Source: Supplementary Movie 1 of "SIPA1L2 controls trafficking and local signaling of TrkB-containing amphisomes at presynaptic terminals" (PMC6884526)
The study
The authors use cultured hippocampal neurons, mice and biochemistry to study how the neurotrophin receptor TrkB is handled in axons, and what part is played by SIPA1L2, a RapGAP protein, and Snapin, an adaptor for the dynein motor.

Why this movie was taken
It is the control (scrambled shRNA) for a Snapin knockdown experiment. It shows an axon of a cultured rat hippocampal neuron overexpressing TrkB-SNAP labelled with the far-red dye SiR647 (shown green) and full-length SIPA1L2-mCherry (magenta). Neurons were transfected at 8 days in vitro and imaged live 96 h later by confocal microscopy at 37 °C. The same axon appears to be shown three times: magenta channel on top, merge in the middle, green channel at the bottom (inferred from the colours; the rows are not labelled). White circles were added by the authors. The soma is to the left, so leftward is towards the soma. The movie is described as displayed at 2 Hz; the real frame interval is not stated for it. 50 frames. Scale bar 5 µm.

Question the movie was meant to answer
Where are the TrkB and SIPA1L2 signals in a control axon, how do they relate to each other, and do they change position over time?

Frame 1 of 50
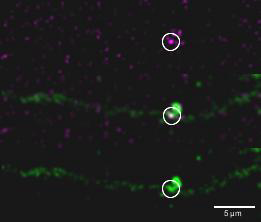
This axon carries TrkB, the BDNF receptor, both in its surface membrane and in internal organelles. In neurons generally, activated TrkB is endocytosed and can keep signalling from the organelle that carries it. Axonal microtubules point their plus ends away from the soma, so dynein, the minus-end motor, hauls such cargo home. Snapin can link late endosomes and amphisomes to dynein (PMC5235353), while SIPA1L2, a RapGAP, could restrain Rap signalling if it rides on the same organelle. The scrambled shRNA should leave Snapin in place, so this axon gives the baseline for whether TrkB and SIPA1L2 share a carrier and whether it moves.

At the start, TrkB-SNAP is spread weakly and unevenly along the axon, with a richer stretch nearer the soma and one intense accumulation midway, centred about 1 µm to the side of the shaft. SIPA1L2-mCherry is concentrated in a compact circled spot on the axon that overlaps the edge of that accumulation and the TrkB beside it, consistent with both proteins sitting on one organelle, though light microscopy cannot prove it. The brightest TrkB lobe has much less SIPA1L2, so it may be a separate compartment, perhaps a cluster of vesicles in a side bouton. A small, dim TrkB dot lies just off the axon on its soma side. The other SIPA1L2 specks do not clearly follow the axon and are probably mostly background. A single frame cannot show whether the shared spot is parked or travelling.

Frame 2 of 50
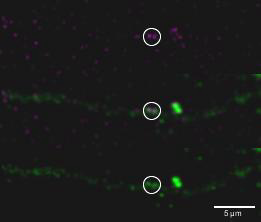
The shared carrier has apparently left the accumulation and moved about 2.4 µm along the axon toward the soma, carrying TrkB and SIPA1L2 together. The overlapping signal beside the bright lobe is gone, and a new patch containing both proteins lies on the axon nearer the soma, inside the authors' circle. The direction fits dynein pulling the cargo along microtubules, probably with Snapin's help, although neither protein is labelled here. The frame interval is unknown, so this step gives no speed, and the link between the two positions is inferred.

The patch is now fainter and drawn out along the axon, with SIPA1L2 split into two weak maxima. It may have moved during the scan, lengthened, or consist of two close carriers; a focus change could also dim it.

The intense TrkB lobe stayed put with only weak SIPA1L2 specks nearby, which supports a separate, stationary compartment.

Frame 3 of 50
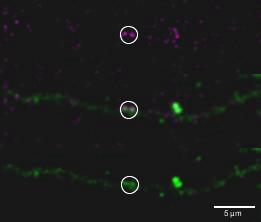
The carrier holding TrkB and SIPA1L2 keeps heading for the soma, advancing about another 2.8 µm along the axon while its two proteins stay together. Two successive steps of similar size in the same direction suggest processive motor transport rather than diffusion, which would wander back and forth. Dynein, probably linked to the cargo through Snapin, is the likely engine, though two steps are still a short record.

SIPA1L2 again forms two maxima, now clearer and nearly 1 µm apart along the axon, with TrkB spread across both. Because the pair persisted through a full step, it may be a stretched, tubular endosome or two organelles travelling in tandem; smearing during the scan is a less complete explanation.

The intense TrkB compartment stays parked. It sits about 1 µm to the side of the shaft, so it may be held in a side bouton, away from the tracks the carrier uses, rather than being cargo on the same route that is simply not moved. Weak SIPA1L2 specks recur over it, so it may hold a little SIPA1L2 too, unless this is bleed-through; presence of the protein alone may not decide whether a compartment moves.

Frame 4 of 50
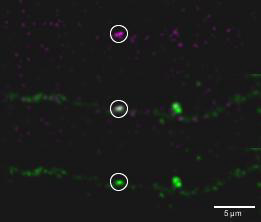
The carrier is still heading for the soma but has slowed, covering about 1.2 µm, less than half of each earlier step, with TrkB and SIPA1L2 still together. Dynein-driven cargo commonly alternates fast runs with slower stretches or brief pauses, as motors detach, meet obstacles or are opposed by kinesin; which applies here cannot be seen.

As it slowed, the carrier became compact and bright: SIPA1L2's two maxima merged into one short spot that coincides with a TrkB peak. This strengthens the case for one shared organelle and weakens the idea of two lastingly separate ones. I was too quick to play down scan smearing in frame 3, since the signal was dim and drawn out during the larger steps. A tubule shortening, two carriers closing up or a return to focus remain possible. A faint speck behind it is too weak to call shed cargo.

The intense TrkB compartment remains parked.

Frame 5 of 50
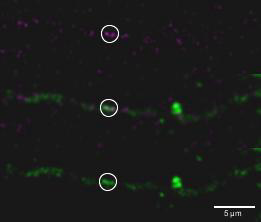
The carrier keeps moving toward the soma at its slower pace, advancing another 1.1–1.3 µm with TrkB and SIPA1L2 still together. Every step so far has had the same direction, so dynein-driven transport remains the best reading, now probably on a slower stretch rather than at a stop.

The carrier is dim and drawn out again, with SIPA1L2 in two maxima about 0.7 µm apart, although this step is no longer than the last, when it looked compact. Its shape therefore does not simply follow step length, which weakens my frame 4 case for scan smearing; a flexible tubular endosome, two closely spaced carriers or changing focus fit as well. SIPA1L2 is slightly richer at the trailing end, which could mean uneven distribution, or just the two channels being captured at different moments.

A weak SIPA1L2 speck still trails by about 2 µm, possibly a small follower, but it is barely above background. The intense TrkB compartment stays parked.

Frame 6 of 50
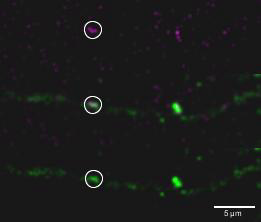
The carrier speeds up again, covering about 2 µm toward the soma with TrkB and SIPA1L2 still overlapping. If the frames are evenly spaced, the slower steps were a temporary phase within one run, as expected when dynein-driven cargo meets resistance or changes how many motors are engaged; neither cause is visible here.

SIPA1L2 has condensed from two maxima into one short patch on the TrkB peak, despite the longer step. This further weakens scan smearing as the main explanation for the stretched shape and favours a flexible organelle or a close pair whose spacing varies, though focus could contribute. No SIPA1L2 speck follows at the earlier distance, so my possible "follower" was probably background.

The intense TrkB compartment stays parked but now has a clearer SIPA1L2 streak along it. Bleed-through is less likely, since TrkB did not brighten comparably, so it may hold SIPA1L2 without moving.

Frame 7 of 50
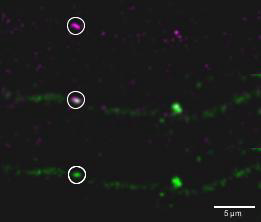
The carrier continues its run toward the soma, covering about 2.1 µm, nearly the same as the previous step, with TrkB and SIPA1L2 still together. Six consecutive steps in one direction are hard to explain by diffusion and fit sustained dynein-driven transport. No TrkB patch remains at its last position, so the receptor appears to travel with the carrier rather than being dropped off. It is now about 1 µm short of the TrkB-rich stretch nearer the soma.

The carrier is compact and SIPA1L2 is much brighter, while TrkB is no brighter. A focus change alone should affect both, but one frame is not evidence of SIPA1L2 recruitment. SIPA1L2 now extends slightly ahead of TrkB, whereas in frame 5 it was richer behind, so a fixed delay between channels does not easily explain both.

The parked TrkB compartment again has a SIPA1L2 spot on it, supporting the idea that it holds both proteins without moving.

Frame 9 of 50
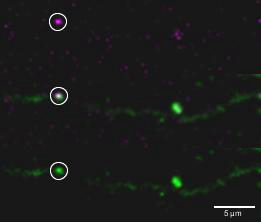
The carrier nearly stopped and then resumed its run toward the soma, with TrkB and SIPA1L2 together throughout. It first crept only about 0.4 µm, then covered about 1.8 µm in the next step, without a visible reversal. Restarting in the same direction suggests a brief obstacle or lapse in motor engagement rather than a switch to kinesin-driven travel, though the cause cannot be seen.

Both proteins were drawn out along the axon during the near-stop and condensed into a round spot after the long step. That is the opposite of what scan smearing predicts, so a flexible endosome or a close pair of carriers fits better.

SIPA1L2 and TrkB coincided while the carrier was almost still, but SIPA1L2 again lies slightly ahead now. This makes a delay between channels more plausible than I allowed in frame 7.

The carrier has entered the zone where the TrkB-rich stretch ended, with no clear sign of merging. The parked compartment stays put and keeps a weak, variable SIPA1L2 signal.

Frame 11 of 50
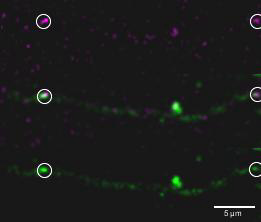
The carrier slows again but keeps heading for the soma, with TrkB and SIPA1L2 together. It covers about 1.2 µm, then only 0.5–0.7 µm, without reversing. It now lies some 2 µm inside the TrkB-rich stretch seen earlier, where crowding or fewer engaged motors might slow it, but that stretch is faint around it and nothing shows fusion.

SIPA1L2 led slightly in frame 9 but now extends behind the TrkB peak. This reversal during travel in one direction weakens the fixed channel delay I favoured then and fits uneven distribution on a flexible carrier or a close pair, though noise matters at this scale.

A second patch containing SIPA1L2 and weaker TrkB is now circled at the distal end of the visible axon. Overlapping signal was already there in frame 9, so it may be another incoming carrier, but its travel is not yet established.

The parked compartment keeps SIPA1L2 on part of its TrkB signal, reinforcing that co-presence does not ensure movement.

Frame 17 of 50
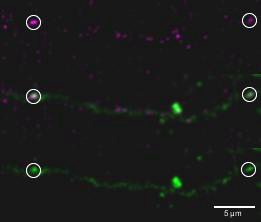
The leading carrier paused and then resumed its journey toward the soma, keeping TrkB and SIPA1L2 together. It barely moved through frame 15, then covered about 1.2 µm over the next two steps, while the parked compartment held its position, so field drift is not the cause. A stop this long suggests that the dynein cargo was held up or its motors were disengaged or opposed, though the frames cannot say which. SIPA1L2 remained during the pause, so losing it is not what stopped the carrier; its dimming in frames 14 and 16 reversed and is probably noise or focus. The carrier shows no sign of fusing with the TrkB-rich stretch.

The distal patch is now more likely a second incoming carrier. It also hesitated, then by frame 17 lay about 0.9 µm nearer the soma, with both proteins overlapping but SIPA1L2 faint. Its net shift is small and comes mostly from the last step, so sustained transport is not yet established, and its near-simultaneous advance with the leader may be coincidence.

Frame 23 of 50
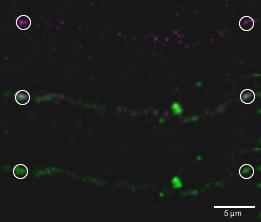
The leading carrier spends most of this interval paused, then resumes its trip toward the soma with TrkB and SIPA1L2 still together. It holds its place through frame 20, creeps about 0.4 µm by frame 22, then covers roughly 1 µm in the last step. Both proteins ride through a second long pause, so they stay associated whether or not the carrier is moving. As it leaves, a gap opens between it and the TrkB-rich axon behind, which argues against fusion there. Its SIPA1L2 is drawn out again and its TrkB more diffuse.

The distal carrier also lingers, appears to shift slightly away from the soma in frame 22, then moves back past its starting point. That suggests loose tethering or opposing motors, perhaps dynein against kinesin, although the outward shift is small. Its net gain of about half a micrometre still does not establish sustained transport.

Both carriers again advance in the same step while the parked compartment stays still. This could be chance or a longer gap between frames.

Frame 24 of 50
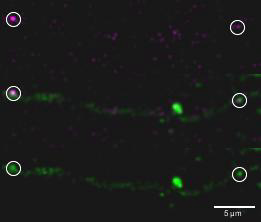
The leading carrier keeps running toward the soma, covering about another 1–1.3 µm with TrkB and SIPA1L2 together. It has left the long pause for a second moving phase, and the TrkB-rich stretch stays behind, so it has passed that region without visibly fusing or being captured there. SIPA1L2 has condensed from a drawn-out patch into a compact, much brighter spot while TrkB changes little. The same switch occurred earlier, so it probably reflects a flexible carrier changing shape or orientation, or focus, rather than new SIPA1L2 being recruited.

The distal carrier also moves about 1 µm toward the soma, its second clear step in that direction. This makes directed transport, probably by dynein, more likely than the loose tethering I suggested at frame 23. Its SIPA1L2 is now barely detectable, although TrkB remains a distinct spot.

The carriers again advance together while the bright TrkB compartment stays parked, ruling out simple field drift; a shared local influence, uneven frame spacing or coincidence remain possible.

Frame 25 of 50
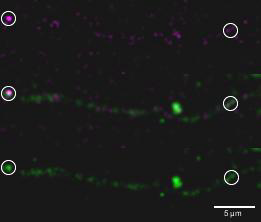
The distal carrier keeps travelling toward the soma, covering another 1 µm or so along the bend of the axon. Two consecutive steps of similar size in one direction strengthen the case for motor-driven transport, probably by dynein. Its TrkB has gone from a spot to a faint streak aligned with the axon, through stretching, smearing or defocus. SIPA1L2 is barely above background, so whether the two proteins are still together is much less certain here than in the leader.

The leading carrier slows to about 0.5 µm but stays compact, with SIPA1L2 and TrkB clearly overlapping. Since one carrier slows while the other keeps its pace, uneven frame spacing cannot explain both, and each cargo probably responds to its own motors and local track.

Several weak SIPA1L2 specks now line up with the axon, so my frame 1 dismissal of such specks as mostly background was too broad; some may be a sparse axonal pool. The intense TrkB compartment remains parked, again with SIPA1L2 on it.

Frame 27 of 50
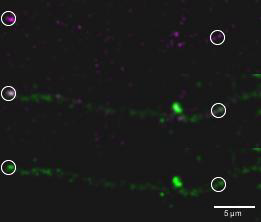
The distal carrier keeps heading for the soma and proves to carry SIPA1L2 after all. It covers about 1.2 µm and then only about 0.5 µm, following the curve of the axon, so four successive steps in one direction now make motor-driven transport, probably by dynein, the best reading. In frame 26 a clear SIPA1L2 spot coincides with its TrkB, which resolves my frame 25 doubt about co-transport. Both proteins are faint and stretched again in frame 27. They dim together after the shorter step, which points to focus or a change of shape rather than scan smearing or selective loss of SIPA1L2.

The leading carrier has paused, with both proteins still overlapping. Its signal lies 0.2–0.3 µm farther from the soma, too little to call a reversal. With one carrier stopped while the other travels, the earlier shared advances look more like coincidence. The parked TrkB compartment, about 5 µm ahead of the distal carrier, stays put.

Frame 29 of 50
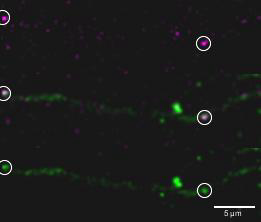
The distal carrier continues toward the soma, covering about 1.2 µm and then 0.7 µm, and closes to roughly 3.5 µm from the parked compartment. TrkB and SIPA1L2 stay together, with six successive steps now in the same direction, so sustained motor transport, probably by dynein, is well supported for this carrier too. Both proteins condense from a broad, faint patch into a compact spot in frame 29, SIPA1L2 brightening more strongly. The carrier probably changed shape or came into focus; recruitment of SIPA1L2 is not needed to explain this.

The leading carrier barely shifts at first, then advances about 0.6 µm toward the soma, ending the pause without losing either protein. It is now close to leaving view.

Behind the distal carrier, a weak SIPA1L2 spot on TrkB-containing axon appears about 1 µm farther from the soma in frame 29 than in frame 28. It may be outward-moving cargo, but two unrelated specks could look the same. The parked compartment keeps its SIPA1L2 and its position.

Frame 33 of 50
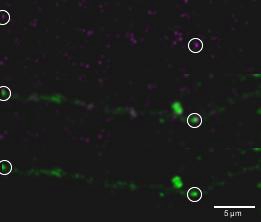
The distal carrier makes slower, less direct progress, gaining about 1.2 µm toward the soma over four frames, with TrkB and SIPA1L2 still overlapping. It appears to advance about 0.6 µm, slip back by a similar distance in frame 31, then advance about 0.9 µm and 0.4 µm. Its signal was faint and stretched in frame 30, so the backward step is uncertain; if real, it could reflect opposing motors or brief loss of grip on the track. The uninterrupted run I described at frame 29 has therefore become halting as the carrier comes within about 2.5 µm of the parked compartment, though no contact or influence is visible.

The leading carrier is nearly still at the edge of view. SIPA1L2 dims and recovers in both carriers, then weakens again in frame 33 while TrkB stays clear, so this looks more like signal fluctuation than dissociation. The possible outward-moving cargo from frame 29 cannot be followed and remains unsupported.

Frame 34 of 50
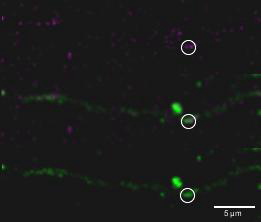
The distal carrier resumes steady travel toward the soma, moving about 0.8 µm with TrkB and SIPA1L2 shifting together. It has now gained ground in three steps running, so the possible slip in frame 31 was at most a brief interruption of what is probably dynein-driven transport. Both proteins are again dimmer and drawn out along the axon, as in earlier phases, which fits a flexible organelle or a focus change and gives no sign of separation. The carrier is now about 2 µm from the parked compartment and shows no contact with it.

The leading carrier has lost its circle but is still just visible at the edge of view with both proteins, so it is leaving the field, not dissolving.

SIPA1L2 specks now line the TrkB-rich stretch near the soma, while those farther along the axon in frame 33 have faded. This supports a sparse axonal pool, but specks this variable cannot be tracked as individual cargo.

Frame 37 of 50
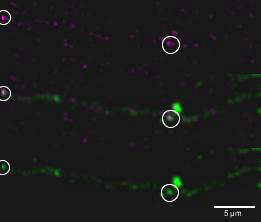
The leading carrier reverses: it moves about 1.4 µm away from the soma over two frames, then returns nearly the same distance by frame 37. TrkB and SIPA1L2 stay together, although SIPA1L2 dims in frame 36. The parked compartment is still, so this is not drift. Kinesin briefly winning over dynein, or elastic recoil after motors let go, would fit, so SIPA1L2 does not seem tied to one direction. My frame 34 statement that this carrier was leaving view was premature, unless another carrier entered as it left.

The distal carrier hovers within about 0.5 µm, then jumps about 2 µm toward the soma with both proteins together, arriving beside the parked compartment without visible fusion. The axon it left returns to about the TrkB level it had before the carrier arrived, so the faint patch there is most simply receptor in the axon itself, and nothing shows that the carrier split. The link rests on one step longer than this carrier's earlier ones, but no other spot with both proteins offers itself as the same cargo. The small TrkB dot just off the axon, still in place through frame 36, now lies under the circle's outline, so it has not evidently moved or joined the carrier.

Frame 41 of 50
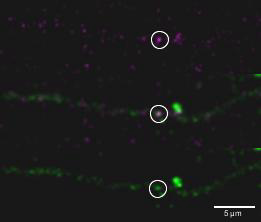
The remaining carrier lingers beside the parked TrkB compartment, then resumes travel toward the soma with TrkB and SIPA1L2 still together. It holds its place through frame 38, gains only a few tenths of a micrometre by frame 40, then advances about 1 µm in the last step. Opposing motors, a brief tether or an obstacle on the track could hold it there; the frames cannot say which.

In frames 39 and 40 TrkB shows two close maxima, but the soma-ward one is the small TrkB dot that has sat just off the axon since the start. The other is the carrier, and SIPA1L2, faint in frame 40, stays on its side rather than on the dot. The pair is therefore a moving carrier next to a stationary dot, not evidence that the carrier stretched or split. Once it moves off, both proteins form one compact, overlapping spot.

The parked compartment stays behind with a distinct SIPA1L2 patch, so the two organelles evidently did not fuse lastingly. The leading carrier is gone from frame 38, probably having left view toward the soma.

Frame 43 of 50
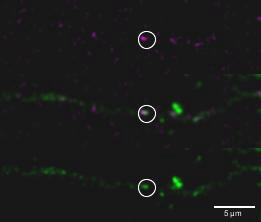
The carrier keeps travelling toward the soma, with TrkB and SIPA1L2 still together. It covers about 0.9 µm and then 0.7 µm, and now lies about 4 µm past the parked compartment. With the step before, that makes three similar steps in a row, so the long halt gave way to a sustained phase, probably driven by dynein. The lingering left no lasting attachment. Both proteins coincide in frame 42; in frame 43 SIPA1L2 lies slightly ahead, an offset that has varied throughout.

The small stationary TrkB dot, without clear SIPA1L2, is plainly visible again behind the carrier. It was there long before this carrier came by, so it is not shed membrane; the carrier passed without carrying it off.

SIPA1L2 over the parked compartment is at its weakest of the movie so far, and in frame 43 lies mainly on the axon-facing side, off the TrkB core. It has stood above background there in every earlier frame, so this is more likely a dip in a variable pool than proof that a neighbouring organelle carries it. Overlapping spots farther out could be further carriers, but their motion is not established.

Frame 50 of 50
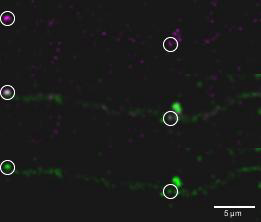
The carrier pauses on its way to the soma and keeps its place, within about half a micrometre, from frame 43 through frame 49. TrkB and SIPA1L2 stay together through most of this halt, again showing that their association does not require movement. In frame 49 TrkB is drawn out, with SIPA1L2 at its soma-distal end, which could mean a stretched endosome or separating vesicles.

Frame 50 does not continue this smoothly. The spot is gone; one carrier with both proteins lies at the soma-side edge, some 16 µm onward, and a fainter one lies beside the parked compartment, over 3 µm back. Earlier steps were under 3 µm, so neither is safely the same organelle. The layout fits between frames 36 and 37: the soma-side carrier lies partway along that return toward the soma, and the other sits where frame 37 had it. An out-of-sequence frame is therefore the likeliest explanation, though new carriers after a time gap remain possible; I would not read a sprint, reversal or split from it.

SIPA1L2 overlaps the parked TrkB again in frames 44 and 48, so its dip in frame 43 was brief.

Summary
In this control axon, TrkB and SIPA1L2 ride toward the soma on shared carriers, probably endosomes or amphisomes hauled along microtubules by dynein with help from Snapin; organelle type, motor and adaptor are not labelled. Times are frame numbers, because the real interval is not stated. The first carrier leaves the side of a bright TrkB compartment and covers about 10 µm by frame 6. It then alternates short advances with long pauses (around frames 11–15 and 17–20), passes a TrkB-rich stretch by frame 24 and slows near the edge of view, about 20 µm from its start. It shows an outward excursion around frames 34–37, if it is the same carrier, and is gone from frame 38.

A second carrier, circled from frame 11, hesitates, then travels steadily from about frame 23 to 29. It becomes halting, lingers by the bright compartment around frames 37–40, moves on by frame 43 and pauses until frame 49. The bright compartment never moves. Frame 50 does not follow from frame 49; its layout fits between frames 36 and 37, so it is probably out of sequence.

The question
TrkB lies along the axon, in a richer stretch toward the soma, in a bright parked compartment beside the shaft, in small stationary dots off the axon and in mobile carriers. SIPA1L2 is mainly in spots that overlap TrkB on those carriers, with a weaker, variable signal on the parked compartment and a sparse pool along the axon. On the first carrier the centres of the two signals usually lie within about 0.2 µm. They move together, mostly toward the soma, with pauses and occasional apparent reversals. Frames 1–9 and 23–25 show this best for the first carrier, frames 26–29 and 40–43 for the second.

The movie answers position and co-movement clearly, but the relationship only partly: overlap and shared travel do not prove binding or one organelle. One control axon cannot show that Snapin is needed. In the companion Snapin-knockdown movie the circled carriers still hold both proteins but stay within roughly 2.5 µm, which fits a need for Snapin in movement more than in association. Neither movie gives speeds.

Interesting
First, both proteins stay together during long pauses (frames 17–20, 43–49), so SIPA1L2 association does not depend on movement. I am fairly confident of the overlap. The cause of pausing is unknown; imaging labelled dynein, kinesin and Snapin at a known frame rate, with a Rap activity sensor, could show whether motor engagement or signalling changes at stops.

Second, the bright TrkB compartment stays parked while carriers pass without lasting fusion. It is centred about 1 µm to the side of the shaft, so it may be held in a side bouton and never meet the passing carriers' tracks. It could be a lysosome-like organelle, a vesicle cluster or membrane accumulation. Its immobility is clear, and SIPA1L2 stands above background over it in every frame; small stationary TrkB dots off the axon lack it, which argues against simple bleed-through. Rab7, LAMP1 and synaptic markers, a surface-only SNAP dye and correlative electron microscopy would help identify it.

Third, the carriers may be amphisomes. In other neurons TrkB travels toward the soma in autophagosomes (PMC5385568), and Snapin couples amphisomes to dynein (PMC5235353), yet TrkB also moves in small signalling endosomes (PMC5427517). The carriers alternate between compact spots and stretched or double signals, but the stationary vesicles of the knockdown movie vary in the same way, so shape alone is weak evidence for pulling by motors; focus and noise could contribute. LC3 and Rab7 imaged with TrkB and SIPA1L2, in fast, simultaneous two-channel super-resolution, could settle identity and shape.

